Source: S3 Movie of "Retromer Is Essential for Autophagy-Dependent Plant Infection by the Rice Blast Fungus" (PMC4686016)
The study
The authors study the retromer, a protein complex that sorts cargo from endosomes, in the fungus Magnaporthe oryzae. They use deletion mutants and fluorescently tagged proteins to test what the complex does during development and plant infection. Conidia (spores) germinate and form an appressorium, the infection structure.

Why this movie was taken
It is part of the basic description of where the retromer core protein MoVps35 is in living cells. The strain is the MoVPS35 deletion mutant carrying MoVPS35-GFP under its own promoter. Green is MoVps35-GFP. Red is not named in the movie caption, but the text says FM4-64, a lipophilic dye used to mark endosomal and vacuolar membranes. The paper describes germinated conidia and developing appressoria; nothing in the frames is labelled. Single merged panel, spinning-disk confocal, 100x objective. Printed clock 0.0 to 14.7 s; about 51 distinct frames, so roughly 0.3 s apart (estimated). Scale bar 10 µm.

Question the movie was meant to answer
Where is MoVps35-GFP relative to the FM4-64-stained membranes, and does its position change over time?

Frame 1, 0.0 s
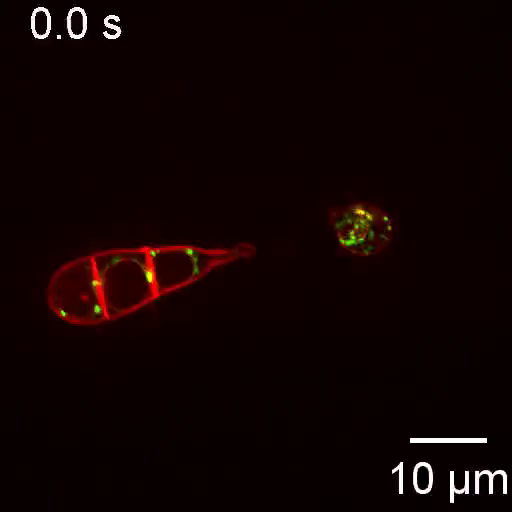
The retromer is a coat complex that assembles on endosomes, and its core subunit, Vps35, helps select cargo. In yeast and animal cells it rescues receptors such as the vacuolar sorting receptor Vps10 from degradation and returns them to the Golgi in small tubules or vesicles. In this fungus other work finds it with the Rab7 homologue MoYpt7 on late endosomes and at the vacuole surface [PMC7814966]. Here MoVps35-GFP replaces the missing native protein, so its signal shows where the core resides. FM4-64 enters the plasma membrane and then follows endocytosis to endosomes and the vacuolar membrane. The movie asks which of these membranes carry MoVps35, and whether it moves over seconds.

The three-celled conidium has probably germinated from its tapered end, with the separate round cell its developing appressorium and the connecting germ tube out of focus. FM4-64 stains the plasma membrane and septa most strongly, but has also reached a thin inner membrane around the large, round, dark compartments of the middle and tapered cells. That marks them as vacuoles, which squeeze the cytoplasm to the cell edges. MoVps35 lies there as a few bright puncta and a faint rim along the vacuolar membrane, suggesting endosomes against it. Overlap at the septa may only mean puncta beside stained plasma membrane. The appressorium is much richer in puncta, some overlapping FM4-64, consistent with active endosomal sorting there. One frame cannot show movement.

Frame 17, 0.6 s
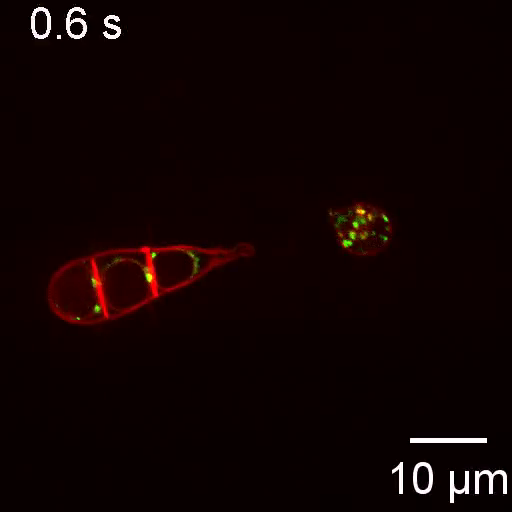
MoVps35 compartments already behave in two ways: some stay put while others move or leave the focal plane within a fraction of a second. The puncta beside both septa hold their places, perhaps because these endosomes are tethered or wedged into the thin cytoplasm between vacuole and septum. In the rounded end cell, a cortical punctum nearly vanishes by 0.3 s, and a smaller, dimmer one lies about 2 µm along the cortex at 0.6 s. If it is the same endosome, it travelled at 3-4 µm/s without being caught between, so a second endosome entering focus is equally possible.

The tapered cell loses its bright punctum but keeps MoVps35 along the dye-stained rim of its vacuole, strengthening the case for endosomes lying against that membrane. In the crowded appressorium, MoVps35 resolves into separate spots, but these first frames are blurred by compression, so little of that change can be read as movement. Only some spots carry FM4-64.

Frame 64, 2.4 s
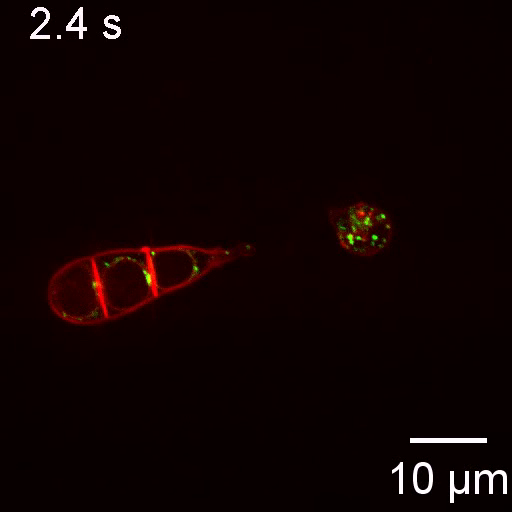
MoVps35 endosomes occupy the conidium's outlet. From 1.2 s, small puncta are seen in the bulb at the tapered tip, and by 2.4 s one lies there and another in the neck. They may have been there earlier, because the first frames are too blurred to show such faint spots. This is probably endosome traffic through the germ tube base, but direction is unclear, and no punctum is seen reaching the appressorium.

FM4-64 now also shows a faint inner rim in the rounded end cell, so a vacuole probably presses its cytoplasm thin too. There, a cortical punctum brightens at 2.1 s within about 0.3 µm of the one lost after 0.0 s, then dims, hinting at a place endosomes revisit. In the tapered cell, the MoVps35 crescent contains puncta that shift along the vacuole's rim, and similar puncta line the middle cell's rim. Mobile endosomes confined to the thin cytoplasm around a vacuole fit better than an even coat on its membrane.

The large punctum at the septum between these cells persists, but the lower one at the other septum fades, brightens at 2.1 s, then smears, so not all septal endosomes are anchored as I suggested.

In the appressorium, an FM4-64 spot overlaps MoVps35 until about 1.8 s, then largely loses it. The endosome may have moved away, or its coat may have come off.

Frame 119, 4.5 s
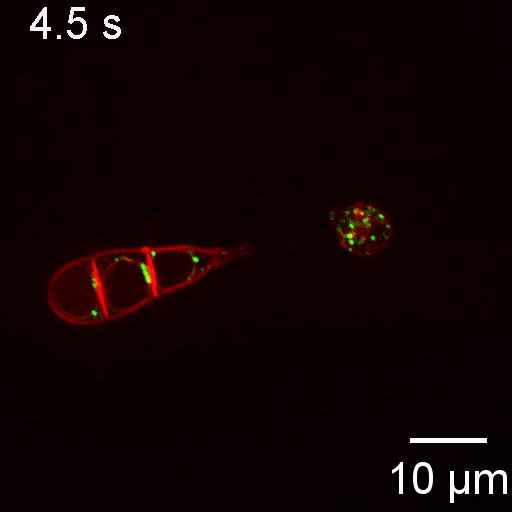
MoVps35 endosomes mostly jostle within small territories, with little net transport. Beside the conidium's outer septum, the punctum I described as smearing keeps reforming at the same place, so it is better read as a loose endosome cluster held locally. At 3.6 s it spreads beside an FM4-64 spot and by 3.9 s is compact again, perhaps a brief contact or just a close pass.

In the tapered cell, rim signal gathers into one bright spot from 3.3 s, suggesting that endosomes cluster or fuse. The middle cell's septal body extends upward along the vacuole into a bar nearly 3 µm long by 4.5 s. Its midline lies about half a micrometre to the vacuole side of the septum's, so it abuts the septum without being centred on it. Endosomes lined up between vacuole and septum fit this better than MoVps35 on the septal membrane.

A punctum in the germ tube neck lingers, shifts outward about 1 µm by 3.6 s, then is lost from view. In the appressorium, MoVps35 again overlaps the FM4-64 spot, weakening my coat-loss idea; passing neighbours or staggered channel capture could explain both changes.

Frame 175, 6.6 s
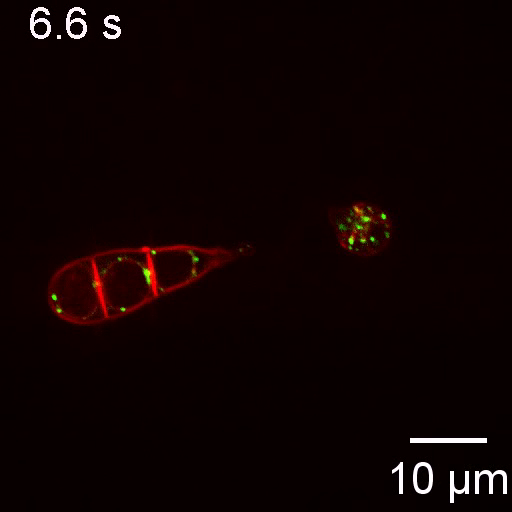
MoVps35 endosomes are less confined than I suggested: the lower cluster beside the outer septum disperses by 5.4 s, so that hold lasted only seconds. At 5.7 s a bright punctum appears at the rounded end cell's far cortex, and by 6.0 s there are two, about 1 µm apart. One stays while the other reaches about 2 µm away by 6.6 s, roughly 1.5 µm/s. Motor-driven transport is a reasonable guess, since late endosomes in this fungus run both ways along microtubules in the germ tube [PMC3731250]. An endosome may have divided, or a second may have entered focus; nothing links them to the lost cluster. FM4-64 spots lacking MoVps35 also flicker within this cell, so not every dyed membrane carries it.

The tapered cell's bright spot opens back into a string of puncta along the rim, favouring clustering over fusion. At the upper end of the middle cell's bar a bright punctum pinches off at 4.8 s, and by 5.7 s a dimmer one lies about 1.4 µm farther along the vacuole. An endosome may have left the bar, although its identity is uncertain between images. The bar's end refills at 6.0 s, supporting a line of separate endosomes, and another punctum appears on the lower rim. In the appressorium, puncta reshuffle without evident net direction.

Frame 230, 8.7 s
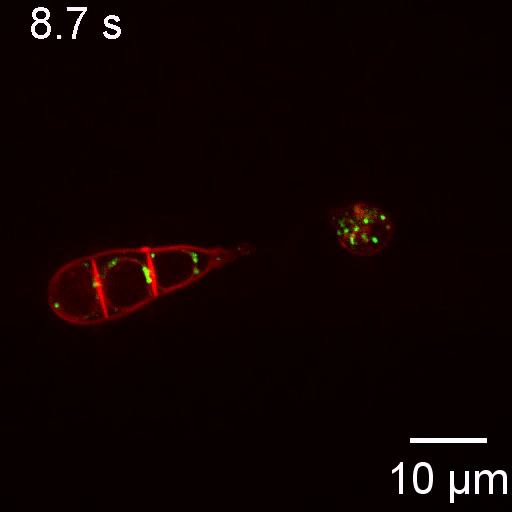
MoVps35 endosomes meet as well as separate. In the rounded end cell, the two cortical puncta close from about 2 µm apart at 6.6 s to just over 1 µm at 6.9 s, as if the upper one reversed at roughly 2 µm/s. Opposed motors could do this, as kinesin-3 and dynein do for early endosomes in other fungi [PMC4148197]. At 7.2 s only the lower punctum is seen. By 7.5 s the bright one lies about 0.9 µm farther up, close to where the upper had been, with a faint remnant below, and it then holds nearly still. The lower endosome may have stepped up, or the upper may have returned to focus as the lower left, so fusion is not required. Nearby FM4-64 spots appear and fade without MoVps35.

The middle cell's bar persists while puncta appear along the adjoining rim from 7.2 s and cluster nearer the outer septum by 8.7 s, so the bar may be a depot exchanging endosomes with the rim. In the tapered cell, faint MoVps35 overlaps the dye-stained vacuolar rim, then resolves into separate puncta from 7.5 s. Endosomes pressed against the vacuole would look the same as endosomes carrying dye themselves. A cortical punctum in the appressorium barely moves as others rearrange, so endosomes differ in mobility there too.

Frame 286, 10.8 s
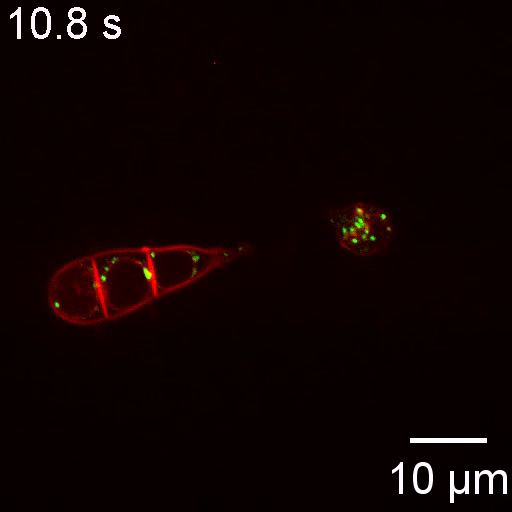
MoVps35 endosomes spread along the middle cell's vacuole while its septal store shrinks. The rim cluster separates by 9.3 s, a punctum brightens beside the outer septum by 9.9 s, and at 10.8 s three puncta are strung along the rim toward that septum as the bar shortens from nearly 3 µm to under 2 µm. This fits the depot idea, but no departure can be followed from the bar to these puncta, and between them faint puncta seem to drift toward the bar as often as away. The two changes may be independent.

In the rounded end cell, the cortical endosome stays put. A second appears about 1 µm away at 9.9 s, in the place where the lower punctum sat until 7.2 s, and is gone by 10.2 s. This may be a stretch of cortex where passing endosomes pause.

A punctum at the base of the germ tube bulb holds its place from 9.0 s, where others appeared briefly at 5.4 and 7.8 s, so my traffic reading was too general: some endosomes dwell there. Fainter puncta flicker in the neck without a steady direction.

In the appressorium, cortical puncta remain while inner ones gather into a central chain. MoVps35 again overlaps the FM4-64 patch at 10.8 s, favouring repeated encounters, although staggered channel capture could contribute.

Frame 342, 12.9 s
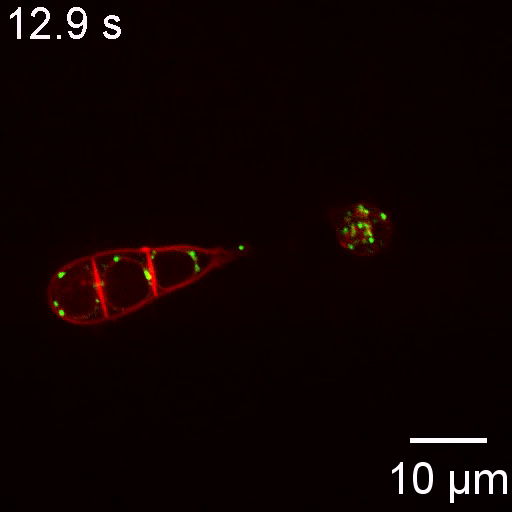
MoVps35 endosomes make a directed run from a cortical pausing site in the rounded end cell. The resident punctum brightens at 11.4 s, lengthens into a close pair at 11.7 s, and then one member leaves along the cortex, ending about 4 µm away by 12.9 s, while the other stays. Averaging 2-3 µm/s, with its fastest step (about 1.7 µm in 0.3 s) early, this fits motor-driven transport better than jostling. The endosome may have divided, or a newcomer may have joined and moved on. By 12.9 s another punctum lies about 1 µm from the resident, where the brief visitor had been, supporting a repeatedly visited site.

In the middle cell, the rim string fades and from about 12.0 s a single bright punctum settles on the rim. The septal body contracts a little more by 11.4 s and then holds at about 1.5 µm, with no matching gain along the rim, weakening the depot idea. The punctum at the base of the germ tube bulb stays, is joined by a second within about 0.7 µm at 11.7-12.3 s, and is one brighter punctum by 12.6 s. Two endosomes may have met there; outward passage to the appressorium remains unseen.

The appressorium's central chain breaks up into an arch of puncta by 12.9 s. Two bright puncta, one cortical and one deeper, hardly move, and MoVps35 still overlaps FM4-64 only partly.

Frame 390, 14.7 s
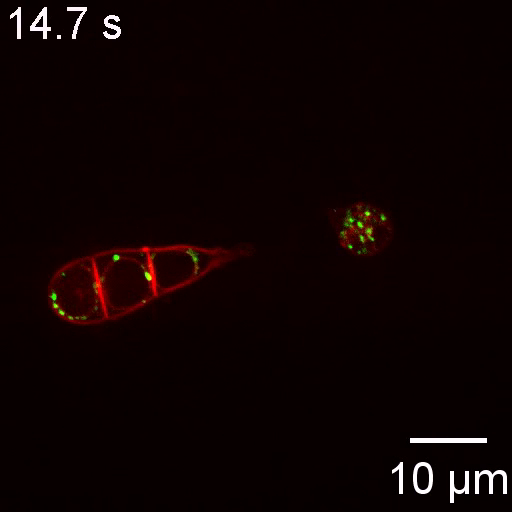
MoVps35 endosomes gather into a file along the rounded end cell's cortex, with puncta about 1 µm apart by 14.7 s. The endosome that ran 4 µm away creeps almost 1 µm farther by 13.5 s, then appears to turn back, covering about 3.7 µm from 13.8 to 14.7 s and ending beside the pausing site. If it is the same one, this reversal fits opposing motors on a shared cortical track better than drift, though a dimmer punctum left near the far end at 14.4 s makes identity less certain. The file's extension toward the septum, mostly after 14.1 s, could be endosomes arriving, dividing or entering focus.

In the germ tube bulb, the dwelling punctum moves outward about 1.5 µm between 13.5 and 14.4 s, dims and is lost: the clearest outward step yet, but still not arrival in the appressorium.

The middle cell's rim punctum and septal body stay put. In the appressorium, inner puncta close into a ring about 2 µm across from 13.2 to 14.1 s, around a core with only weak FM4-64, and break apart by 14.7 s. They may briefly surround a small vacuole or other organelle, or be a chance arrangement; the fixed puncta do not join the reshuffling. Over 15 s, then, MoVps35 stays mainly on discrete endosomes, some mobile and some held, overlapping FM4-64 only partly and intermittently.

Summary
Retromer assembles on endosomes and, in yeast and animals, returns receptors to the Golgi before they are degraded. MoVps35-GFP here marks discrete puncta, probably endosomes, in the thin cytoplasm around the large vacuoles that fill the conidium's three cells and whose membranes carry FM4-64. Puncta are more crowded in the round cell, the likely appressorium.

Some puncta are held: the body beside the middle cell's inner septum lasts from 0.0 to 14.7 s, although it lengthens to nearly 3 µm and shrinks again to about 1.5 µm. Others travel. In the rounded end cell, two cortical puncta separate to about 2 µm by 6.6 s and draw together by 6.9 s. One punctum then leaves a pausing site at 11.7 s, lies about 4 µm away by 12.9 s, creeps farther until 13.5 s, and apparently returns by 14.7 s, when a file of puncta lines that cortex. Motor-driven transport is likely, though no microtubules or motors are labelled here: late endosomes in this fungus need microtubules to move [PMC3731250]. In single companion movies, steps above 0.5 µm in 0.3 s are about 1% of tracked steps with the microtubule drug MBC, against about 8% with DMSO and 9% with latrunculin A. Puncta occupy the germ tube base, but none is seen reaching the appressorium, whose inner puncta reshuffle throughout, forming a brief ring at 13.2–14.1 s.

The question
The movie answers in part. MoVps35 lies on puncta along or very close to the FM4-64-stained vacuolar membranes, rather than coating them evenly, and inside the plasma membrane. This agrees with its reported place on late endosomes and at the vacuole surface [PMC7814966]. Separate FM4-64 spots overlap it only in part: clearly in the appressorium at 0.0 s, weakly at 2.4 s, when an FM4-64 spot there largely lacks MoVps35, and again at 10.8 s. Overlap at the septa may be mere proximity.

Position clearly changes over time: the rounded end cell differs at 0.0, 6.6, 10.8 and 14.7 s, while the middle cell's septal body stays. Because puncta and vacuolar rim are too close to resolve and only one focal plane is shown, the movie cannot say which puncta are on the vacuole, which are separate endosomes beside it, or what fraction carries dye.

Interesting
1. One stretch of cortex in the rounded end cell, with two places about 1 µm apart, holds puncta while others come and go (5.7–14.7 s, and briefly at 0.0 and 2.1 s). It could be a tether or a place where microtubule tracks end. Moderate confidence in the pausing, low in the cause. Test: image it with labelled microtubules, then ask whether the site survives MBC or loss of dynein or kinesin-3.

2. The middle cell's septal MoVps35 body persists as its shape changes, and may be a depot of clustered endosomes. High confidence in persistence, low in exchange: one punctum seems to leave its upper end between 4.8 and 5.7 s, but its identity is uncertain, and body and rim signals tend to rise and fall together rather than trade. Test: photobleach it and watch recovery, with Rab5 and Rab7 markers and electron microscopy.

3. FM4-64 spots and MoVps35 separate and overlap again in the appressorium. Endosomes may meet briefly, or retromer may load at only one stage of maturation. Low confidence, because moving endosomes and staggered channel capture could mimic this. Test: simultaneous two-camera, fast volume imaging with an FM4-64 pulse-chase.

